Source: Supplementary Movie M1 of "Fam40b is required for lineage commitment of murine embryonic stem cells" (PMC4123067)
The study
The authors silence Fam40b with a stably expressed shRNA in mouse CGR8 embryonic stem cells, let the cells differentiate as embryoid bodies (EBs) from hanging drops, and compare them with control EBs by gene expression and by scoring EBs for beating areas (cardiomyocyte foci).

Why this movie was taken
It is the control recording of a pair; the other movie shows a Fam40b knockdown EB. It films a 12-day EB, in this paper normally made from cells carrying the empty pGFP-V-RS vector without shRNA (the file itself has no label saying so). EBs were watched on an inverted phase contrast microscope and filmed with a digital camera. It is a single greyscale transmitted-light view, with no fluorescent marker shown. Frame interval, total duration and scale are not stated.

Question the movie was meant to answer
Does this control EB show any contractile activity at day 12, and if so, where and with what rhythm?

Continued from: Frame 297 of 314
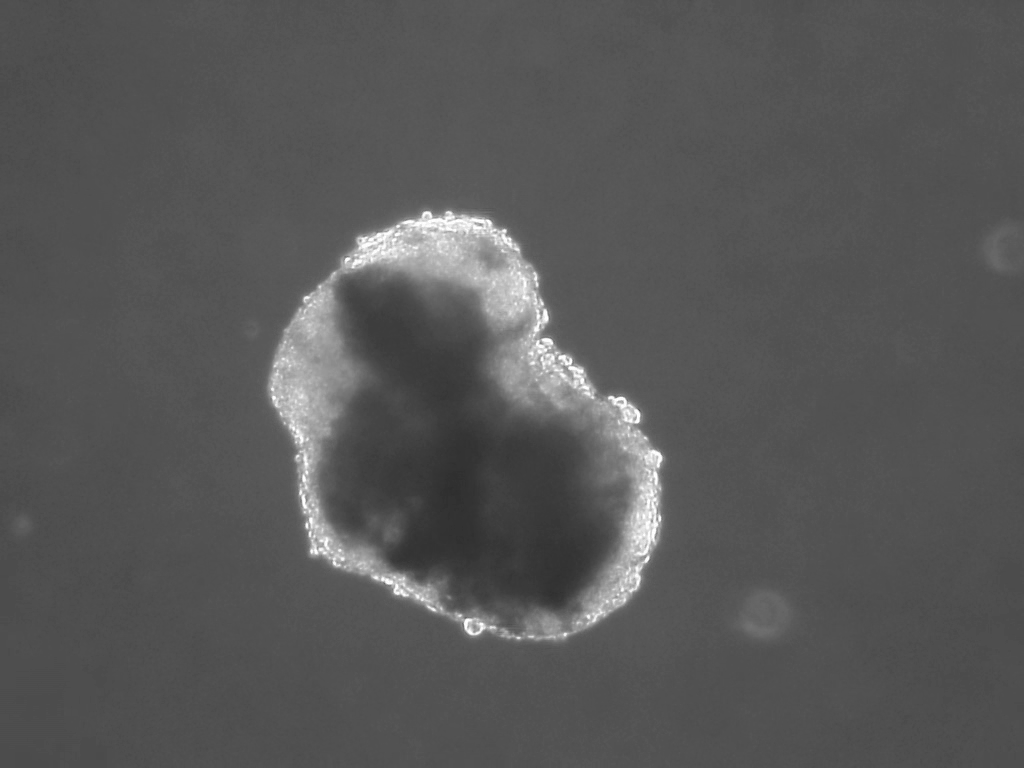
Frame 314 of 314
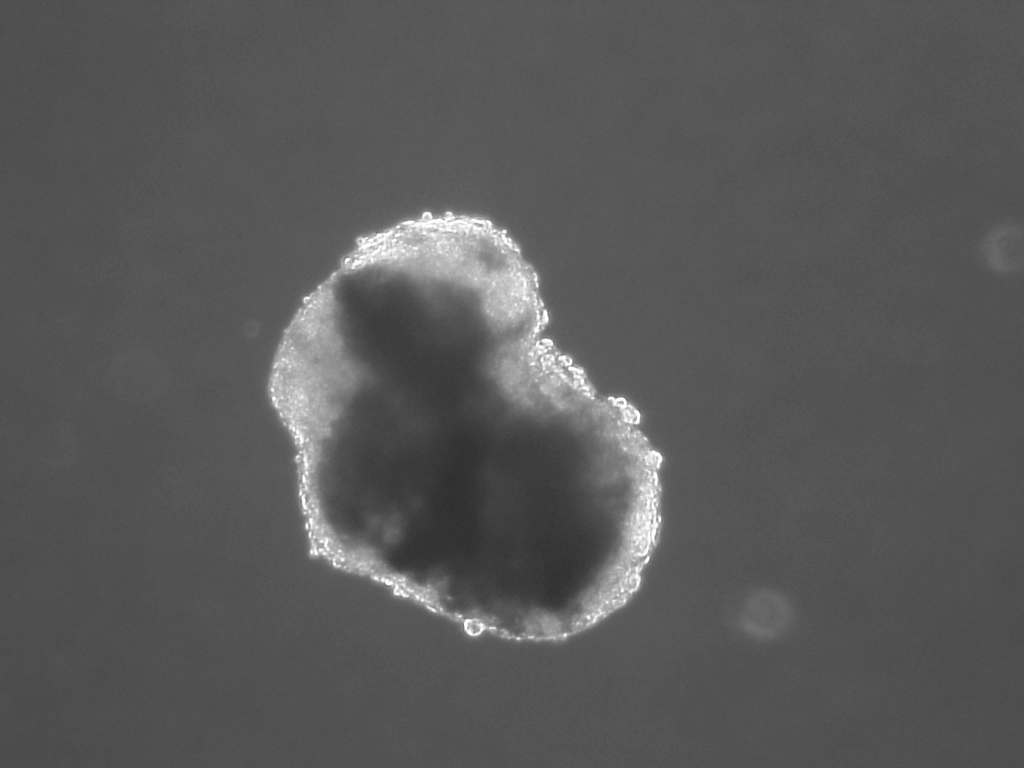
The embryoid body fires a sixteenth twitch and relaxes, so its pacemaker is still working as the recording ends. Right after the resting frame, the larger lobe's rim, the waist cells and the rounded cell on its far margin move together in the usual direction, peaking within about two frames. They are mostly back three frames later and then hold still. The smaller lobe's outer end moves only about a quarter to a third as far, and the out-of-focus objects stay put. Probably one more calcium transient shortened the sarcomeres and was cleared.

The onset falls about 22 frames after the fifteenth, and the closing rest is too short for another beat to be overdue. Over the movie, this control body therefore shows small but regularly recurring contraction: sixteen beats, 17 to 22 frames apart and about 19 on average, with none skipped. The rhythm favours cardiomyocytes, although no marker confirms them. The pivoting conceals the focus, and the unknown frame interval prevents a rate.

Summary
This day-12 embryoid body behaves as mostly passive tissue moved by a contractile focus, probably cardiomyocytes. In such cells, spontaneous depolarization raises calcium and sarcomeres shorten; calcium is then cleared and stretched neighbouring tissue recoils. The movie shows only the movement, not these steps.

The body beats from near the start to the end. Sixteen twitches begin near frames 9, 26, 43, 65, 83, 103, 123, 143, 165, 183, 200, 220, 238, 258, 276 and 298. At each one the larger lobe and its attached cells swing together, by about 1% of that lobe's width, toward the flank opposite the waist cells. The swing peaks within about two to three frames, mostly reverses within the next three to four, and is followed by rest. Its size is nearly the same every time, which suggests that much the same cells contract at each beat. The body also creeps along its long axis, larger lobe leading. It does so mainly in small steps at the beats, so its shape is held but not its exact position.

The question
Yes, this control body shows recurrent contractile activity. Frames 1–41 contain the first two beats, 41–64 the third pull and recoil, and 64–69, 103–106, 142–146, 164–168, 275–279 and 297–314 show clear repeats. Reversals against particle drift, while out-of-focus objects stayed put, argue against flow or stage movement.

The rhythm is fairly regular: gaps run from 17 to 22 frames, about 19 on average, with no beat skipped. No rate per minute follows, because the frame interval is unknown. Location is unresolved: movement grows steadily from the smaller lobe's outer end to the larger lobe's far margin, as in a turning body, and the core is opaque. The companion movie, of a knockdown body, shows no comparable twitch, but one body of each kind cannot show how Fam40b affects beating.

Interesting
1. At every twitch the rim turns by about half a degree, around a point near or beyond the smaller lobe's outer end, without measurable narrowing of the larger lobe. The core texture moves less than the rim on either side, so the body may also roll slightly, or its core may deform. One off-centre focus could be turning a loosely held body. I am confident of the turn, less so of a single focus. Calcium imaging with a cardiac reporter, or displacement mapping of a restrained body, would test it.

2. Beats nudge the body along: most of its slow creep falls within the ten frames after each onset, and it hardly moves between beats. A quick pull and slower recoil against uneven contact with the dish could ratchet it forward. I am confident of the steps, not of the mechanism. Slowing the pacemaker, for example with ivabradine, which slows mouse stem-cell-derived cardiomyocytes in other work [PMC4575154], should slow the creep in proportion.

3. The smaller lobe is broadly translucent at its rim, and its outer end moves least. It could be a cystic, endoderm-lined region, but its small movement is what nearness to the pivot predicts, so this says nothing about whether it holds contractile muscle. Confidence is low, since translucency mainly reports thickness. Sections stained for endoderm markers and cardiac troponin would decide.

